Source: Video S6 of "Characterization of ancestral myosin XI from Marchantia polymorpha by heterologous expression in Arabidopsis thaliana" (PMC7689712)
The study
The authors put the single myosin XI of the liverwort Marchantia polymorpha into Arabidopsis cells and plants, and test what this actin-based motor protein does there.

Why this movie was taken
It belongs to a set comparing the cytoplasm of epidermal cells of the third-leaf petiole between genotypes. The file's caption names a GFP movie, but the frames are grey transmitted-light images, and the numbering in the main text makes this the plant line 4KOR-XI-2pro: a quadruple mutant lacking Arabidopsis myosins XI-1, XI-2, XI-K and XI-I, carrying GFP-fused full-length Marchantia myosin XI under the Arabidopsis XI-2 promoter. The genotype is therefore likely but not certain. Differential interference contrast (DIC), single panel; no fluorescence is shown, so grey levels report optical relief, not a marker. By the methods, one frame every 0.5 s for 30 s (60 frames). There is a white scale bar, but its length is not stated.

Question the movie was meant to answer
Does material in the cytoplasm of these cells move, and if so how fast, along what paths and how steadily?

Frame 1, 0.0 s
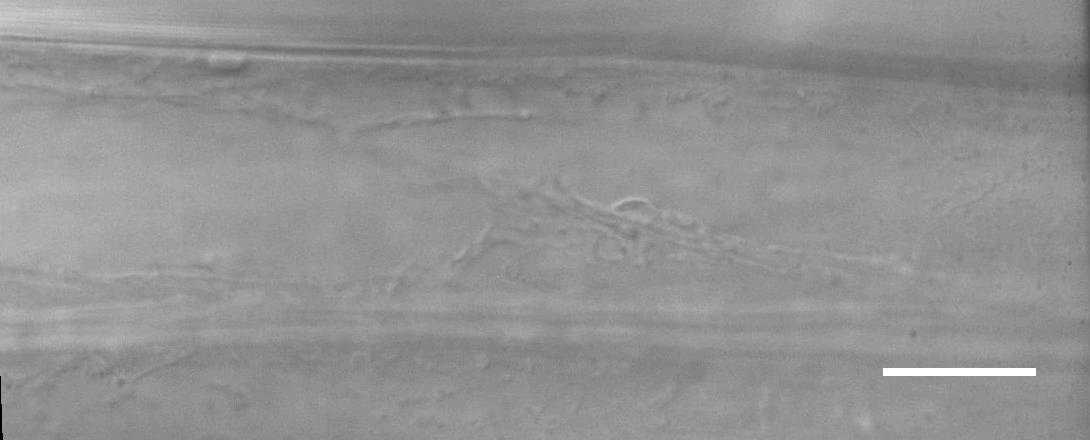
An elongated petiole epidermal cell fills most of the view, with its side walls running lengthwise and part of a neighbouring cell lying beyond one of them. In cells like this a large vacuole occupies most of the volume and presses the cytoplasm into a thin layer against the wall and into strands that cross or skirt the vacuole. Known work places actin bundles along these strands. Myosin XI motors walk on them using ATP, hauling ER and other organelles, and the moving load drags the surrounding fluid along as cytoplasmic streaming. Arabidopsis shares this job among several myosins XI, and losing XI-1, XI-2, XI-K and XI-I together severely slows it. If the genotype is as inferred, the liverwort motor must now supply most of the drive, so the movie tests whether it can move this cytoplasm.

At this moment the cell has the tracks that streaming would need. Thin strands converge on a granular cytoplasmic mass in mid-cell, one branch angles toward the side wall, and others taper along the cell's length. The curved edge in that mass is probably an organelle or a membrane fold; DIC cannot identify it. Strands also run near both walls and in the neighbour. This architecture shows organised cytoplasm, but a single frame cannot reveal whether anything is moving.

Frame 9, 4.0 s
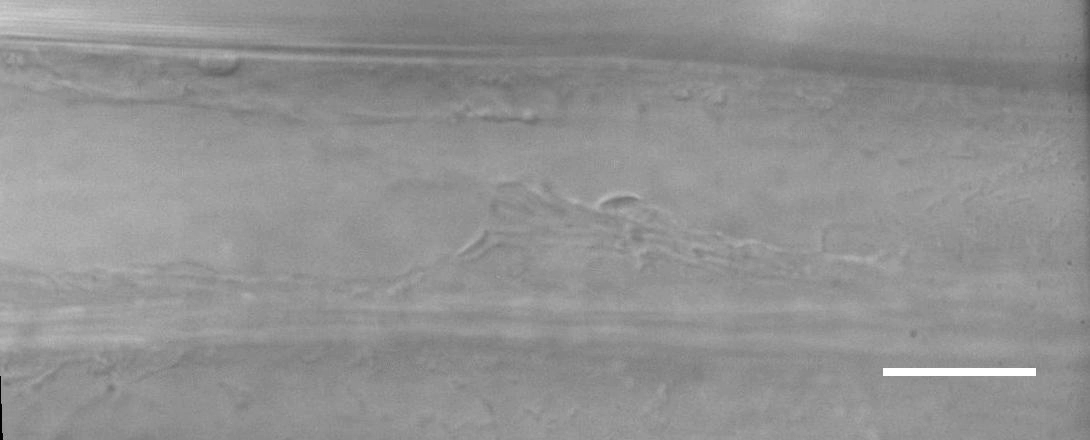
The cytoplasm is moving, and its strands are being rebuilt within seconds. The branch angling toward the side wall smooths into a continuous concave edge by about 1.5 s, then gathers into a thicker spindle by 3.5–4 s. The strand beneath the opposite wall flattens and its material becomes beaded at one end. Both walls stay put, so the cytoplasm itself is moving rather than the specimen. Probably myosin XI is hauling ER and other organelles along actin while the bundles slide and the strands' membranes follow under tension; DIC cannot show the motor, and remaining Arabidopsis myosins could contribute.

Transport is uneven. The curved-edged body shifts about a tenth of the scale bar in the first 1.5–2 s, then almost stops, as if held by competing strands. A granule in the neighbouring cell creeps a similar distance more gradually. Strand texture near the wall changes too much between frames to follow individual cargo, so these slow bodies do not set the streaming speed.

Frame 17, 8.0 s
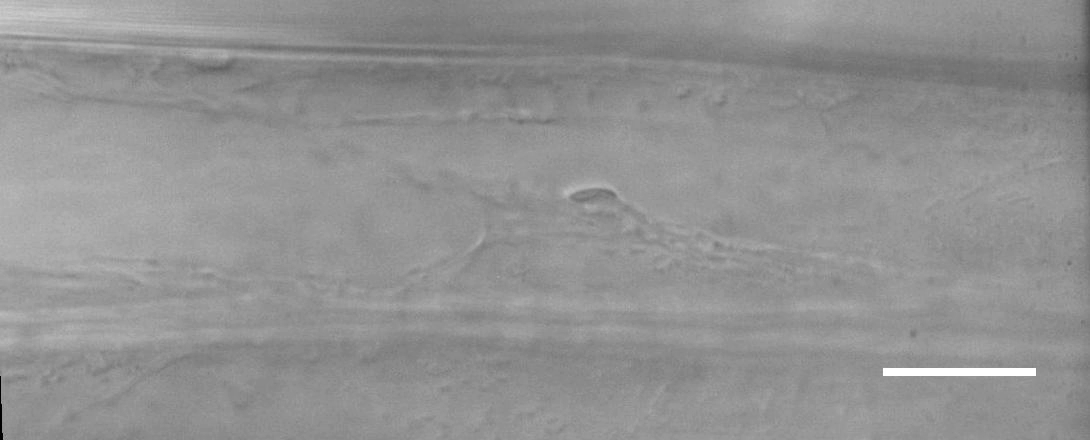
The cytoplasm moves cargo in opposite directions along different strands, which argues for transport on separate tracks rather than specimen drift. The curved-edged body creeps until about 5.5 s, then travels nearly three times faster toward the branch junction, covering about a fifth of the scale bar in all. Its earlier near-stop was therefore a pause. Meanwhile the beaded end of the strand near the opposite wall extends the other way. Oppositely oriented actin bundles could explain this, since myosin XI walks toward the barbed end, although sliding bundles would look similar. Far behind the body, in thin cytoplasm toward the opposite wall, a faint granule stays parked from about 2.5 s to 7.5 s, so small cargo also waits.

By 7.5–8 s the body shows a closed, lens-shaped outline, favouring an organelle over a membrane fold; a plastid or ER body is possible. The thick spindle on the side branch thins by 5.5–6 s into a concave, forked junction, with a faint strand leading away across the cell. Its material probably redistributes along the connected strands while membrane tension pulls the junction smooth, though some loss of contrast may be cytoplasm leaving focus.

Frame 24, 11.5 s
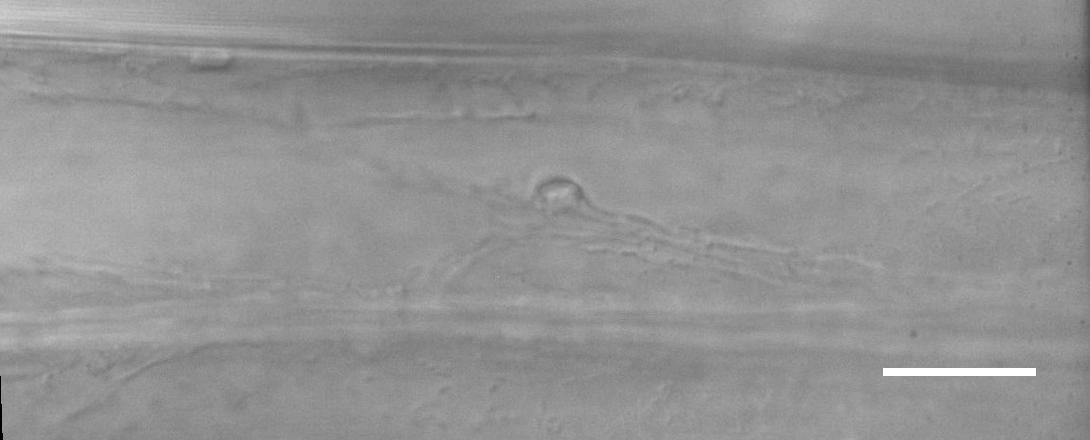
Two loads now run in opposite directions at very different speeds, which is much stronger evidence for independent tracks than any strand end. Far behind the large body, the faint granule that had been parked sets off at about 8 s and covers almost nine-tenths of the scale bar by 11.5 s, away from the body, at close to 30% of the bar per second after 9 s. A wait followed by a straight, fast run fits small cargo picked up by a motor on an actin bundle, though streaming fluid could also carry it. The body is still drawn toward the branch junction at only 6–7% per second, covering slightly over a fifth of the scale bar and slowing after about 11 s; it may be towed by a moving strand.

From about 10 s the body's flat lens opens into a rounded, ring-like profile. Probably a disc-shaped organelle is turning as its strands pull unevenly, although a focus change or real deformation would look similar. Behind it, the granular cytoplasm draws out into smoother, nearly parallel strands, while the sharp junction softens into a broad curved branch, probably as tension shifts. A small body beside the far wall stays put, so motion remains local. The nearby strand's beaded end now recedes the same way as the large body, so that strand end can reverse.

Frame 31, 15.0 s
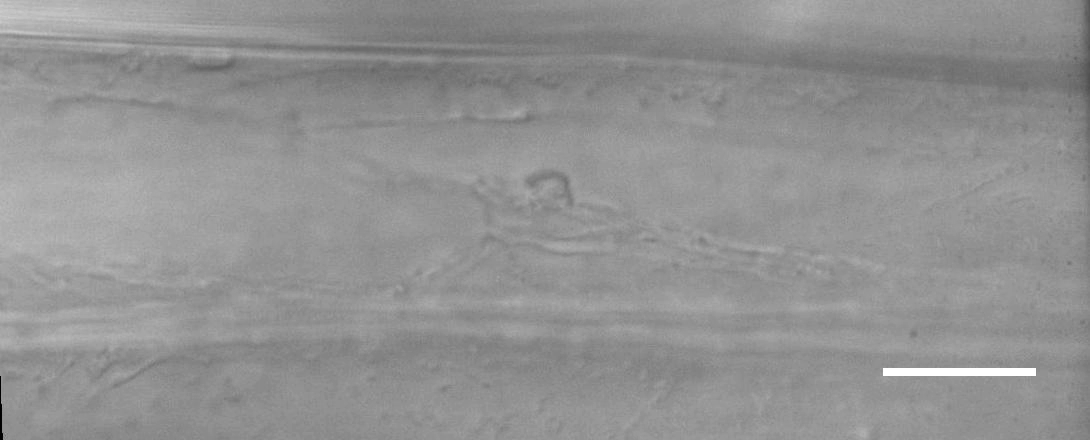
The large body has nearly stopped while the cytoplasm around it keeps reorganising, so a stalled load does not mean a stalled network. It gains only about 5–7% of the scale bar in 3.5 s, less than a third of its previous advance. From about 13 s its rounded outline becomes a hook, with a steep trailing side that meets a strand. This reopens a folded membrane or cup-shaped structure, so I was too confident in favouring an organelle, although tilt or focus could also hide one edge.

Ahead of it, the broad curved branch sharpens into an angular junction by 14–14.5 s, and a cross-link then joins it to granular material beyond the body. Probably strands are zipping, splitting and coming under tension as motors pull on ER and actin; some granules may have bypassed the body, but I cannot track them singly. The beaded strand end barely moves, while a strand in the neighbouring cell shortens and changes course, so remodelling is not confined to one cell.

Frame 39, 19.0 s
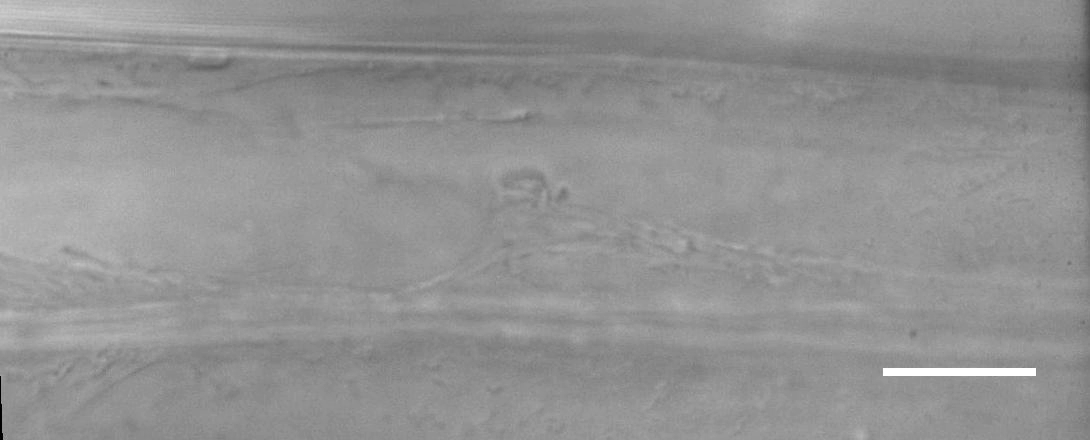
The large body resumes its journey, so the near-stop was another pause in stop-and-go transport. It advances about 16% of the scale bar in 4 s, at least twice its previous pace, and slows after 17 s. A granule on the strand behind it creeps the same way. Shared direction fits cargo on one actin bundle, but a sliding strand towing both would look alike.

The body flattens into a lens again as the hook comes apart. From about 17 s the steep trailing limb shows a gap from the lens, and by 18.5–19 s it has contracted into a small dark granule at the trailing side. The granule therefore more likely came from the hook than from cargo catching up from behind. Probably part of a compound load was pulled free or folded away, though a tilting body could give the same picture.

The cross-link ahead blurs from about 15.5 s and has largely faded by 18 s, while the side-wall branch straightens and joins the strand beneath the body in one smooth arch. Probably tension is merging the junction as ER and actin are redistributed, though some material may have left focus. Strands near both side walls also change course, yet the beaded strand's end stays put, so movement remains unequal between tracks.

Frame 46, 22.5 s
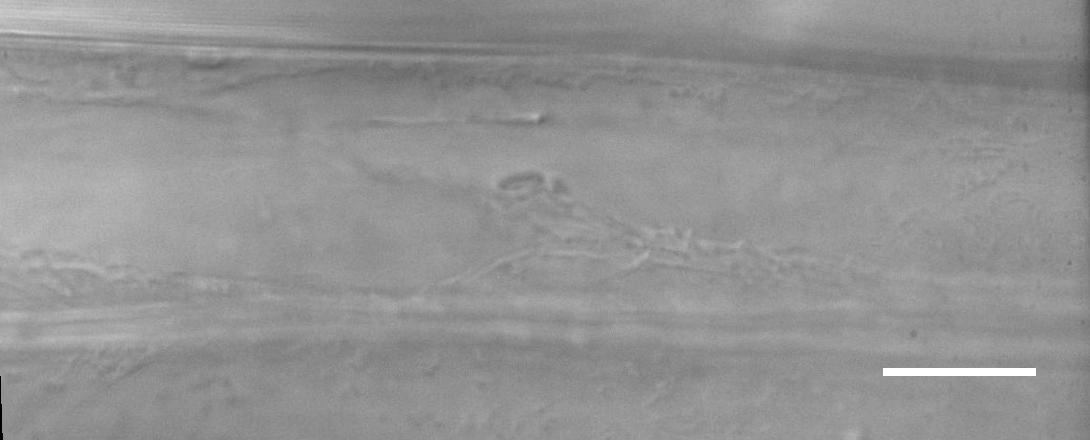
The large body stalls a third time while the strands around it keep remodelling, so the load is probably tethered or evenly pulled rather than short of moving cytoplasm. It stays within a few percent of the scale bar and only tilts. The small granule keeps its place at the trailing side, suggesting that the two are linked or held by the same strand.

From about 21 s, the smooth arch beneath them opens into a mesh. New oblique strands run from the body to the arch, granular material bunches behind the body, and a short fork appears by 22.5 s. Probably actin bundles are unzipping as ER redistributes, though focus may reveal some strands.

The beaded strand's tip meanwhile extends steadily by about 7% of the scale bar, opposite to the body's earlier travel, partly restoring the case for opposing movements. Farther along the side wall, a dark strand end creeps the other way until 21 s, then apparently sweeps faster and flattens into its strand. A curved strand in the neighbour loses its far limb by 21 s.

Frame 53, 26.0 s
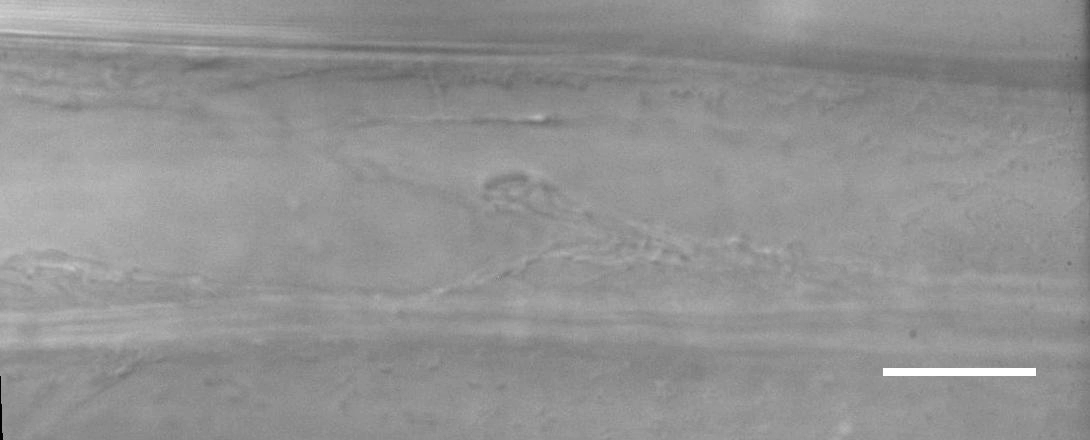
The large body is released slowly from its third stall, creeping about 8% of the scale bar in its earlier direction over 3.5 s, roughly half the pace of its last run. The small granule travels with it, so the two are probably linked or carried on one strand. By 26 s the body caps a granular cluster, which suggests ER or other cytoplasm gathered around it, though tilt or focus could expose the same material.

Behind it, the mesh resolves again. The oblique links and short fork are gone by 25–26 s, leaving one strand trailing from the body and a granular arch below, with a clearer gap between them. Probably actin bundles re-zip as membrane tension pulls loose links in.

The beaded strand's tip now barely advances, so its extension was also intermittent. Near the side wall, a strand end curls into a loop by 23–23.5 s, then reopens into a low arch. Across that wall, several oblique strands in the neighbour give way to one main branch.

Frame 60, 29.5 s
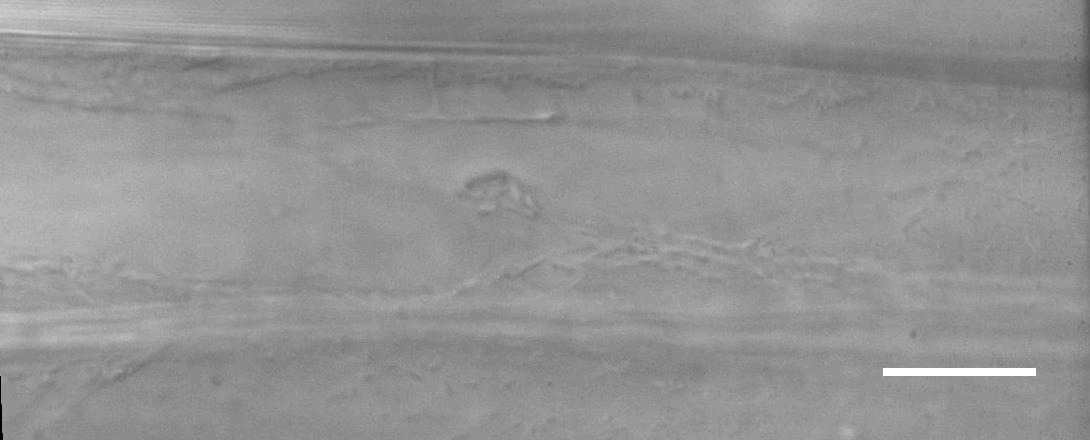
The released body has settled into a somewhat faster and steadier run, so its third stall was a reversible hold as well. It covers about 12–13% of the scale bar in 3.5 s, and its granular cluster travels with it as one load. The strand trailing from it is itself a track: a small dark granule on it runs after the body at about 7% of the bar per second from 26 to 28 s, more than twice the body's pace, and reaches the cluster by about 28.5 s. The cluster's sharp rear edge at 29.5 s is probably this newly arrived cargo. A body moving more slowly than cargo on its own strand is probably held back by size, drag or competing attachments, rather than by a slow motor. The trailing strand then fades, perhaps by leaving focus.

Meanwhile the granular arch draws out into smoother, nearly parallel strands. Its foot slides along the side wall opposite to the body, which may be tension reshaping the strand rather than cargo transport. Faint granules in thin cytoplasm toward the opposite wall also move opposite to the body, supporting independent tracks, while the beaded tip barely advances.

The cytoplasm is therefore mobile but stop-and-go. In the companion clip that the same numbering assigns to the unrescued mutant, granules mostly jiggle in place, so the travel seen here fits rescue by the Marchantia motor, although one cell each cannot prove it.

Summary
In this vacuolated petiole cell, cytoplasm lies against the wall and in strands through or around the vacuole. In plant cells, myosin XI walking on actin hauls ER and organelles and drags fluid along. Probably that happens here, though DIC shows neither motor nor actin.

The cytoplasm moved throughout, while the walls shifted by no more than about 2% of the scale bar. One large body crept, sped up after about 5.5 s, and nearly stopped by 15 s. It resumed until 19 s, stalled until 22.5 s, then crept and ran again to 29.5 s. It gained nearly one scale-bar length, always in the same net direction, and ended with a granular cluster as one load. Small cargo was faster. A granule parked until about 7.5 s ran almost nine-tenths of the bar the opposite way by 11.5 s, and another caught up with the body at about 28.5 s.

The strand network kept remodelling around the body. The side-wall branch was a fork at 8 s, an angular junction at 15 s, an arch beneath a mesh at 22.5 s and nearly parallel strands by 29.5 s. Motors, sliding bundles and membrane tension probably all contribute.

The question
The movie answers it largely, in relative units. Material clearly moves. The large body averaged about 3% of the scale bar per second and reached 6–7% around 8–11 s. The fastest granule followed clearly reached close to 30% per second, four to five times the body's best. Without the bar's length these are not absolute speeds, and fainter cargo may be faster still.

Paths run roughly lengthwise along the strand system, in both directions. Motion is unsteady: the body stalled before 5.5 s, near 15 s and at 19–22.5 s, the granule waited about 5 s before its run, and the beaded strand tip extended mainly between 19.5 and 25 s. By the same numbering, the unrescued mutant's clip shows granules mostly jiggling in place, and the wild-type clip shows much denser traffic. Other work finds that losing these four myosins abolishes streaming (PMC4591342). The pattern fits partial rescue by the Marchantia motor, but one cell of inferred genotype per line cannot prove it.

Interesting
First, the load changes from lens (8 s) to hook (15 s) to cluster-capping body (29.5 s), and its trailing limb becomes a separate granule at 17–19 s. It could be a tilting plastid or a membrane sheet gathering ER. The profile change is certain, its identity is not. Plastid and ER markers with fast z-stacks would decide.

Second, a large load stalls while neighbouring strands remodel, and a small granule outruns it on its own trailing strand. Drag, tethering or opposing pulls on the large load could explain this better than a slow motor. I am confident of the pauses and the catch-up but not of a tether. Imaging actin and the GFP-fused motor together, then cutting the strand with a laser, would test it.

Third, a granule runs fast one way while the large body travels the other. This probably means oppositely oriented actin bundles, though counterflowing fluid or sliding bundles are possible. I am confident of the directions, less so of the cause; the granule is faint. Tracking labelled actin and cargo, with latrunculin B to remove actin and matched speeds in the unrescued mutant, would separate these.

